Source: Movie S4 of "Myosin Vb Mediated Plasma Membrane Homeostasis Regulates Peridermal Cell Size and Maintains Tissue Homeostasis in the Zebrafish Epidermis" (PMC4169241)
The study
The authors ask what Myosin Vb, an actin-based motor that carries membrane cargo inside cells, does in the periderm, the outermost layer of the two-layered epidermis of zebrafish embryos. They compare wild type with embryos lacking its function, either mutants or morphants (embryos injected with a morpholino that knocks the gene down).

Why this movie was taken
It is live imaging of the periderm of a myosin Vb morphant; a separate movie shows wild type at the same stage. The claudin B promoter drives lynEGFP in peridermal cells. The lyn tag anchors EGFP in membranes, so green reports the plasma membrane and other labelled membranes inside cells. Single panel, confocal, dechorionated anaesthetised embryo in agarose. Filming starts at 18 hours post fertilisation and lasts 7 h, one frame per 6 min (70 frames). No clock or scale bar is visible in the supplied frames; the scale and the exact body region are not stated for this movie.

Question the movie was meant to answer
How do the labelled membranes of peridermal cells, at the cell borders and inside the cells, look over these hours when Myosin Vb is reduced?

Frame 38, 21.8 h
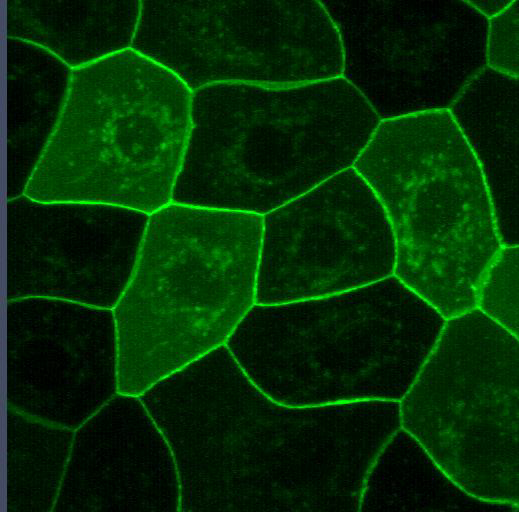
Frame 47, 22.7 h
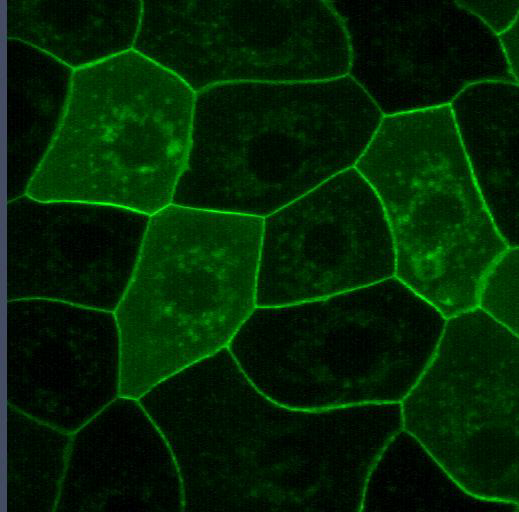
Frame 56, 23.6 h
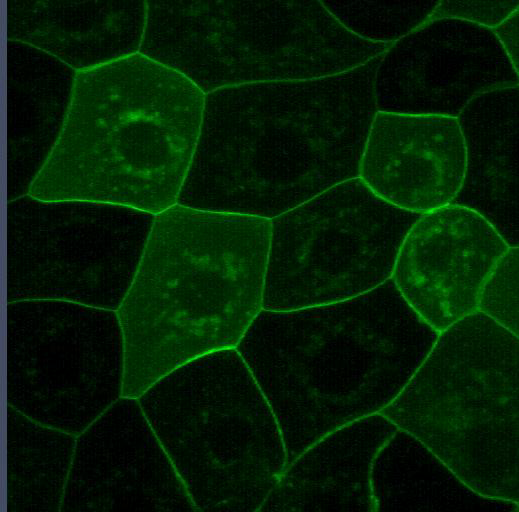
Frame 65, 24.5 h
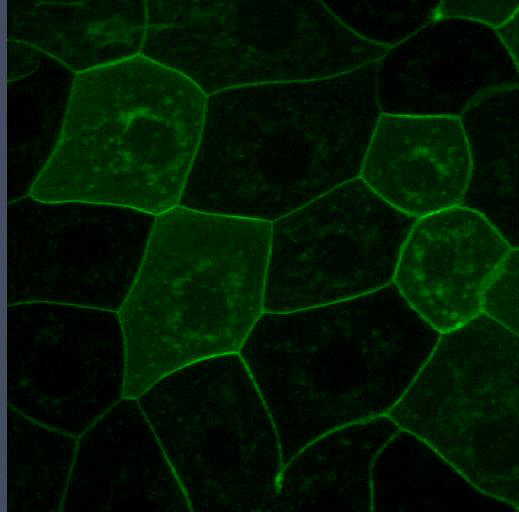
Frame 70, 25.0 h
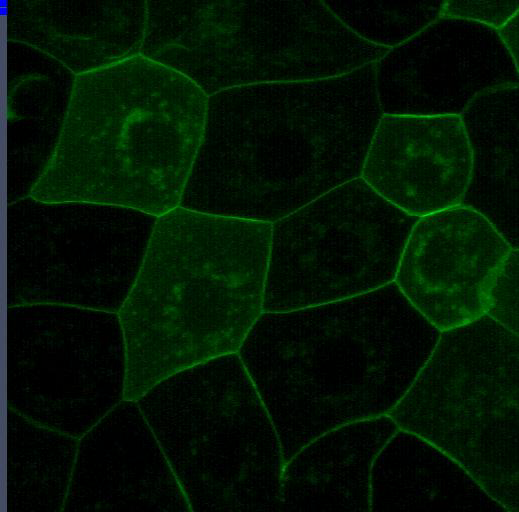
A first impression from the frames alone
One contact brightens and bows into the central cell after its neighbour divides, and stays that way. Seen: up to about 23.2 h this contact is nearly straight and no brighter than the cell's other borders. By 23.4 h it is a concave arc bulging into the central cell and is that cell's brightest border, while its left and upper borders keep dimming. Both the curvature and the excess signal remain visible to 25.0 h. The notes do not describe this. Inference: the new daughter may press on its neighbour, and the stressed junction may gain membrane, steepen, or form folds. Local membrane enrichment at an old contact despite reduced Myosin Vb would mean delivery or retention at borders is not globally lost. The frame as a whole also looks somewhat brighter at 23.4 h than at 23.2 h, so the contrast between contacts of the same cell matters, not absolute intensity.

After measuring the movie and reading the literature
Neighbour's division bends and briefly brightens one border
When a skin cell in a Myosin Vb-depleted fish embryo divides, the daughter bulges into its neighbour, as daughters also do in a normal embryo, and at this one border the membrane label rises by about half for roughly an hour and a half, which borders of another dividing cell nearby did not do.

What could not be tested comes first: there is no z-stack, tension reporter or trafficking reporter, so the cause of the brightening is open, and the brightening failed to repeat at a second division in the same field.

A dividing cell in a sheet must deform its neighbours. Here a large dim peridermal cell of a Myosin Vb morphant cleaves between frames 51 and 57, and its upper daughter faces a bright, non-dividing cell. At that one contact the bow grows from 4-5 px to about 10 px, and the label rises in absolute terms, 411 to 556 in three frames, while the cell's top and upper-left borders keep bleaching. Against seven reference contacts the excess is about 1.5-fold over frames 53-66, concentrated where the contact bulges. The frame as a whole does not brighten. Similar steps do occur elsewhere, in 2 of 13 other contacts, but at frames 35 and 42; at frame 53 only this contact and, a frame later, the cleft wall next to it jump.

Two details of the first report need correcting: the contact was already concave, and only the curve persists, since the excess is 1.3-fold and fading by frames 67-70.

The curve is ordinary. In wild type at the same stage 5 of 5 usable contacts in two divisions swing outward. In this movie the daughter's left wall does so too, and 3 of 4 newly measured contacts of a second dividing cell. It is not caused by loss of Myosin Vb. Work on the same tissue already notes that neighbours change shape during cytokinesis.

The brightening is one case. The profile keeps its width while the integral rises for narrow and wide windows, against simple steepening, and the adjoining cleft wall gains up to 1.9-fold. A local change in wall height or in its position in the optical layer fits best, as inference. But 0 of 4 newly measured contacts of the second dividing cell brighten at division, and 0 of 5 in wild type reach 1.4-fold, with saturation limiting that comparison. So rounding does not generally brighten borders.

The suggestion that delivery to borders is 'not globally lost' is compatible but untested: signal per length in one view is not membrane amount, and a morphant keeps some protein. 'Stressed' is unmeasured; in Xenopus, cadherin tension is similar in dividing and non-dividing cells.

The source paper uses this movie for smoothing borders and vesicle pools; Figs 2, 4, 5 and S7 plot nothing like it. I score it low.

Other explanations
1. Steepening of a tilted wall with no extra membrane in the layer (about 15%). Against: FWHM stays about 4 px while the integral rises about 45% for windows of ±5, ±10 and ±13 px (482-493 to 695-710). Survives if the tilted part lay outside the imaged layer.
2. Global focus, gain or bleaching (<5%). Against: smooth frame mean; at frame 53 no other contact steps by more than 1.14 apart from the cleft wall. A purely local focus change is part of the leading explanation.
3. Real delivery or retention of membrane at the old contact, or mechanical reinforcement (about 15%). For: integral rises although the contact lengthens. Against: not seen at the second division, no trafficking or tension measured.
4. Ruffles or folds (about 10%). For: wild-type mitotic borders ruffle and morphant walls thicken locally at frames 49-52. Against: the contact is smooth and narrow when brightest.
5. Ordinary fluctuation of single contacts, coinciding by chance (about 5-10%). For: two unrelated steps of similar size occur in other contacts at frames 35 and 42. Against: timing, and two adjoining walls of the same daughter step together.

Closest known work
Nearest, PMC4309568 (opened by keyword): zebrafish superficial epithelium at 30 hpf, actin reporter, states that neighbours of a dividing cell change shape during cytokinesis. Same tissue and shape response. Left as new: only the membrane-label rise at one contact in a Myosin Vb morphant.
PMC8034978 (opened by keyword): Rab25 in the zebrafish EVL; cytokinesis as a multicellular process, curved contacts in mutants; different stage, defect and measurement.
PMC5361196 (opened by keyword): Xenopus; cadherin tension similar in dividing and non-dividing cells, junction deformed by the ring; no per-contact membrane label.
PMC7132200: abstract only, E-cadherin falls in mitotic rounding. Herszterg 2013 and Higashi 2016 are known here only through citations; not opened.

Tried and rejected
First vertices were offset by the label strip and redone. Whole-left and lower-left paths of the second dividing cell jump at the furrow; their bows are not used.

Measurements against a general brightening: second cell's top contact 0.99 to 0.94; four further contacts 0.96, 0.92, 0.73, 0.73 at frames 54-57. Its lower-left upper-daughter wall rises only transiently (about 600 to about 780 and back). Its short southern contact reads 1.85 at frames 64-69, over an hour late, with a wide pre-division spread (IQR 414-595) and interpolated endpoints; not used, but it could be a late gain.

Wild type: contacts A, B, C, E raw are at or below about 1.1x in most post-division frames, up to 64% saturated; F rises about 1.2x (760 to 920) while references run from a fall (R2) to a 15% rise (R4), so within reference scatter. Contact H was dropped as its endpoints change identity. RefC itself reads 1.21 at frames 53-56.

